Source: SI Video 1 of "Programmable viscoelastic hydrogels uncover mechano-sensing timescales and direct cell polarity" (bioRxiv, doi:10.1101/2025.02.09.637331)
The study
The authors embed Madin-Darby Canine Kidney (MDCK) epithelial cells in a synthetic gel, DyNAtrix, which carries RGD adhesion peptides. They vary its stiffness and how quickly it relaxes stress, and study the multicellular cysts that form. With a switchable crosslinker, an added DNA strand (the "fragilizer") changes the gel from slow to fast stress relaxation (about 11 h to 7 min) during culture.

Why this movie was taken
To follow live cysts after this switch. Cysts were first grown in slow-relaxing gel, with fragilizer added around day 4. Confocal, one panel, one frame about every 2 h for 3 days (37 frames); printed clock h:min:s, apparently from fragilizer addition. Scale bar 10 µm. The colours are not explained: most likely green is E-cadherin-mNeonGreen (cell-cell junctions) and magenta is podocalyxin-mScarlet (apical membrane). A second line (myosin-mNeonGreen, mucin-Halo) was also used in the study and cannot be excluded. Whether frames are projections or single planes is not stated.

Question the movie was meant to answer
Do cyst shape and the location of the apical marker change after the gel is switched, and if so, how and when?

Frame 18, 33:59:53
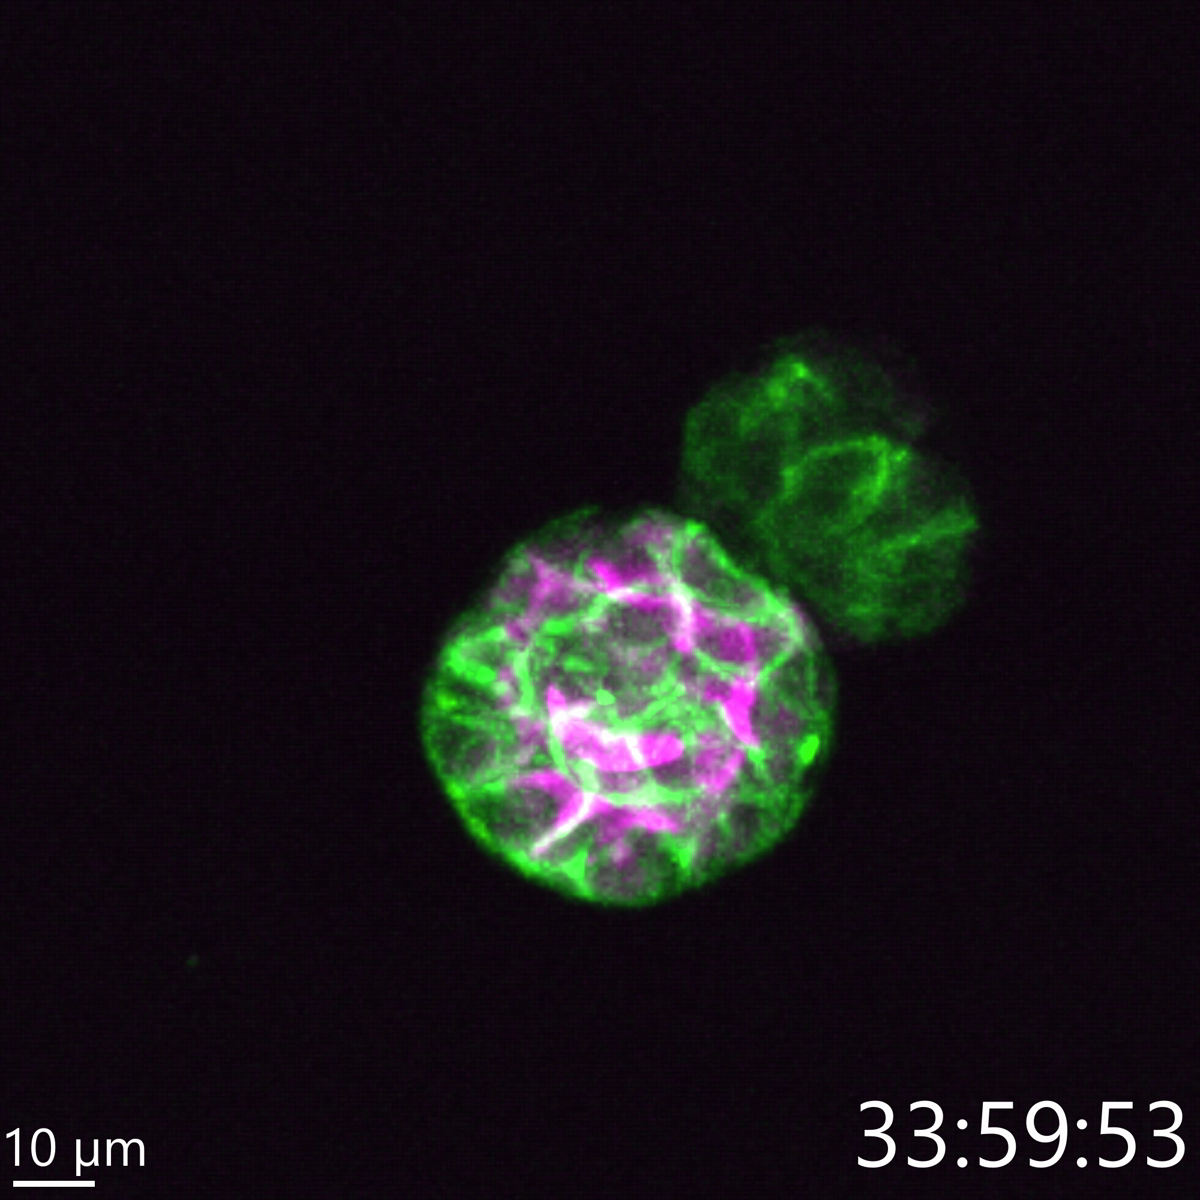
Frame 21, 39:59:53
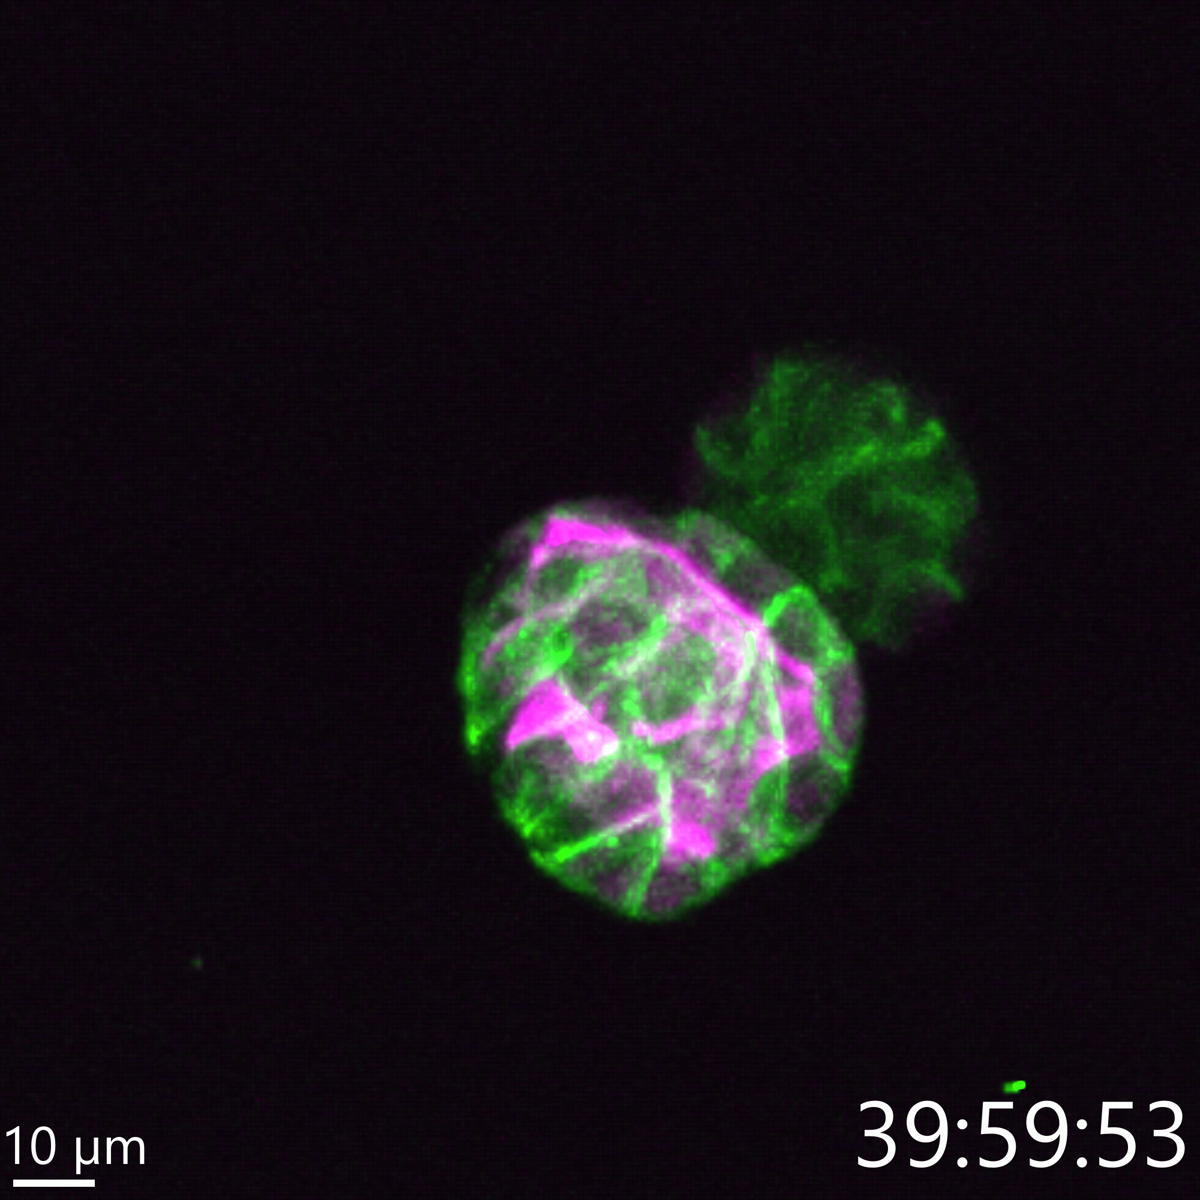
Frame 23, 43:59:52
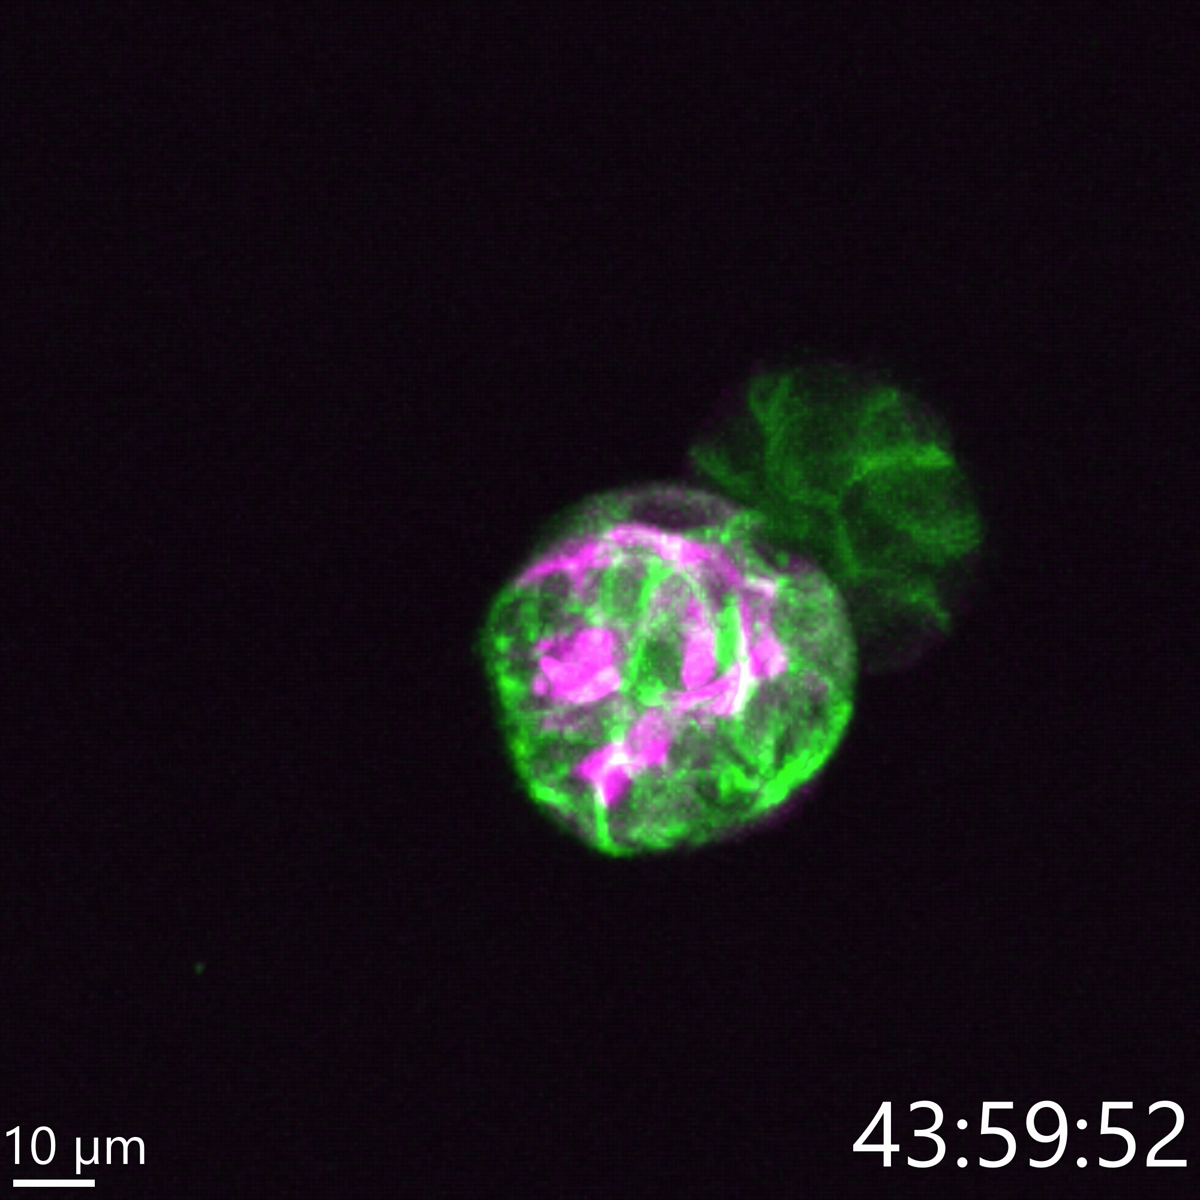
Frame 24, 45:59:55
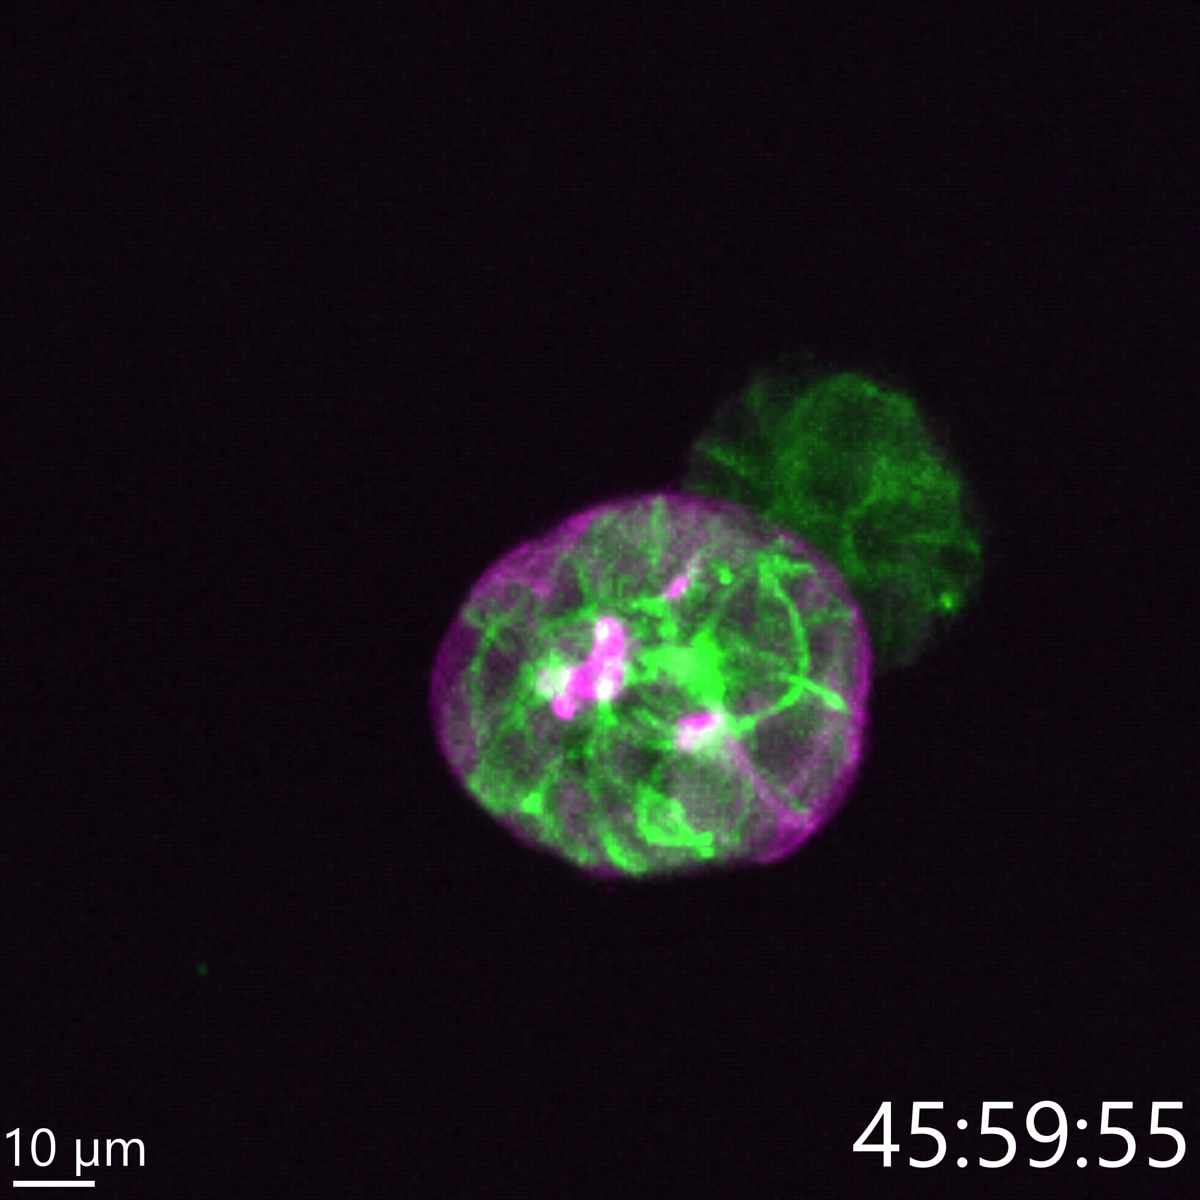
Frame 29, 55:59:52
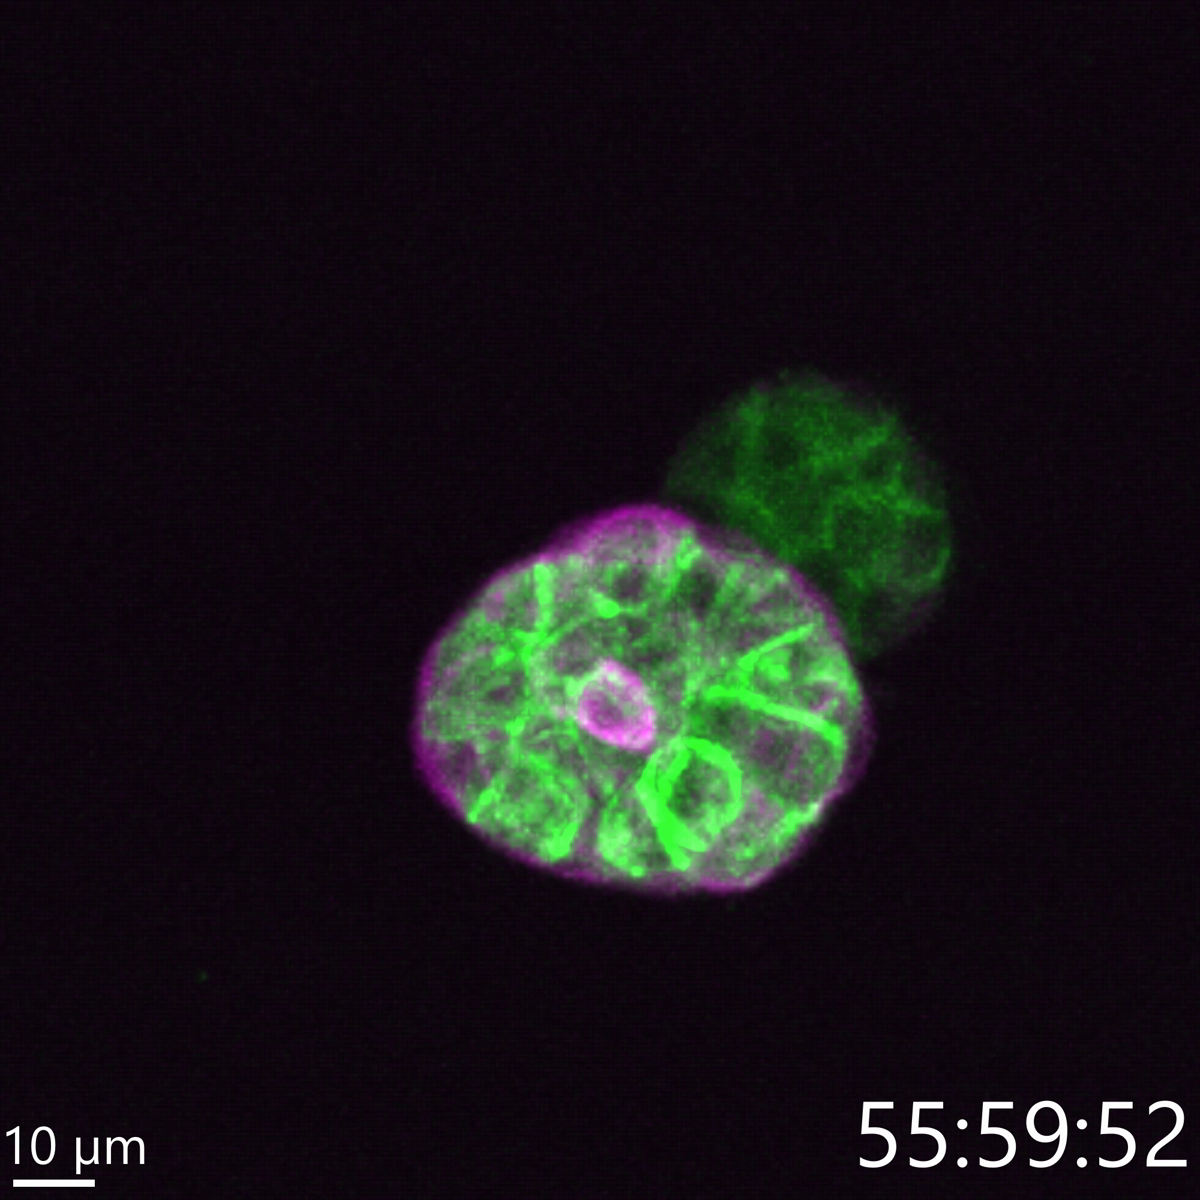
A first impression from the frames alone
Candidate lumen-to-surface pore caught open, then resolving. Seen: at 46 h a thin podocalyxin line runs outward from an inner pocket to the coat; at 48 h a wedge joins the coat in the same sector; at 50 h the wedge is gone and the coat there is bright. Inference: a lumen breaks through and pours its apical membrane onto the outside, so eversion rather than transcytosis may drive at least part of the flip. It also lies on the opposite side from where the apical band came nearest the rim at 38-42 h, so the thinnest-looking wall need not be where the cyst opens, although rotation could have moved that wall.

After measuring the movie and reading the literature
Cyst shrinks, then flips from one side
In one kidney-cell cyst whose gel had been loosened, the cyst suddenly shrank, its "inner-surface" marker first appeared outside on one side, and two hours later a strand of that marker joined an inner pocket to the surface in the same sector; this may mean that the cyst opened there and turned inside out, but no opening was seen.

No test here shows an open pore: there is no lumen dye, junction marker or fast 3D imaging. What can be tested is whether the reported strand is real, whether it is special, and what comes before it. All of this rests on one cyst, with one other filmed flip for comparison.

A cyst can become apical-out by re-sorting membrane proteins or by opening and turning over. The source paper reports a switch within 2 h without gradual outer build-up, and the passages I read do not choose.

The strand is real: at 46 h it runs from an inner pocket to the lower-right coat, peak 127-166 against flanks of 66-108. At 48 h a wedge lies in that sector; at 50 h it is gone and the coat there is the brightest of twelve sectors. But it is not special by itself. The search that finds it (31, against at most 10 in later frames) scores 13-58 before the flip, when lumen arms point outward, and 48 in Video 2 some 16 h after that cyst flipped.

The stronger evidence comes 2 h before the strand. At 44 h the outline shrinks by 12-13%, and the first coat lies outside the E-cadherin rim in three adjacent sectors only, 300-320 degrees, under 5 of 5 threshold pairs. At 46 h 20 of 27 testable sectors are coated. The neighbour is steady meanwhile, so a shift of the whole focus is unlikely. The apical band had neared the rim about 190 degrees away, where weaker hits appear at 38-40 h.

I favour local opening and shrinkage near 44 h followed by eversion, the strand being a remnant, at about 50%. Trafficking with a podocalyxin-bearing contact or leftover lumen arm has 30%, a mixture 15%. E-cadherin along the inner strand, a persisting second pocket and saturated magenta all keep these alive.

The full sequence repeats in 0 of 1 other movie. Video 2 shrinks 4.5% before its flip but 5.1% later. A lumen branch reaches its rim at 28 h, yet coat already covers 25 of 36 sectors and is weakest beside the branch. Fig. 4g appears to print this moment without comment; Figs S10-S13 show no inversion in time.

Break, collapse and eversion are already proposed for MDCK spheroids under a Rho activator, and laser wounding triggers eversion. What remains new is a candidate case in a gel made to relax faster. Minute-scale imaging of a trapped lumen dye would decide: loss at the shrinkage supports opening, retention through the flip refutes it.

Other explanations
1. Trafficking of apical proteins to the outer surface, the strand being a lateral contact or leftover lumen arm that carries podocalyxin: about 30%. For: E-cadherin along part of it; similar strands at other times; coat nearly all round within 2 h; inner lumen persists. Against: first coat in one sector only, in register with the strand; abrupt shrinkage.
2. Mixed, one of several lumens opening while other coat is delivered by trafficking: about 15%. For: several pockets, one persisting. Not separable at 2 h.
3. Focus, tilt or projection overlaying a pocket and the coat: about 5%. Against: neighbour steady in brightness, area and sharpness. A rotation of this cyst alone is not excluded.
4. Noise or display scaling: rejected for the strand (contrast) and patch (5 of 5 threshold pairs).

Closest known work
Nearest, PMC13405224 (opened; J Cell Sci 2026): MDCK spheroids under a Rho activator; proposes local breaks in cell-cell adhesion, rapid lumen collapse, then collective eversion; laser ablation everted 4 of 5 wild-type cysts. Same: cell line, proposed sequence, apical-out within matrix. Differs: drug or laser trigger, Matrigel, laminin-integrin requirement (no eversion found in collagen); here a synthetic RGD gel made to relax faster and no imposed break. Left as new: the candidate sequence after a change in gel relaxation, in 1 cyst.
Narayanan et al. 2023 (not opened; known only as cited there): earlier eversion work and model.
PMC6391775 (opened; Co 2019): enteroids taken out of matrix evert as a unit and expel lumen contents; it cites Wang et al. 1990 for MDCK reversal by migration of proteins between poles, the rival here.
PMC10716043 (not opened; abstract): earlier DyNAtrix paper; the abstract shown does not mention inversion.

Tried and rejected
Strand as unique evidence of a pore: rejected after extending the search to frames before the flip and to Video 2. Strand as first breakthrough: rejected, coat patch 2 h earlier. "Away from the neighbour": rejected, a flank. Patch as a threshold effect: rejected, 5 of 5 pairs. Global focus shift: not supported, neighbour steady. Magenta conservation as proof of membrane transfer: rejected, saturation. Shrinkage in Video 2 as a clear repeat: rejected, a larger fall follows the flip. First run of the added tests gave no output; rerun as a check.

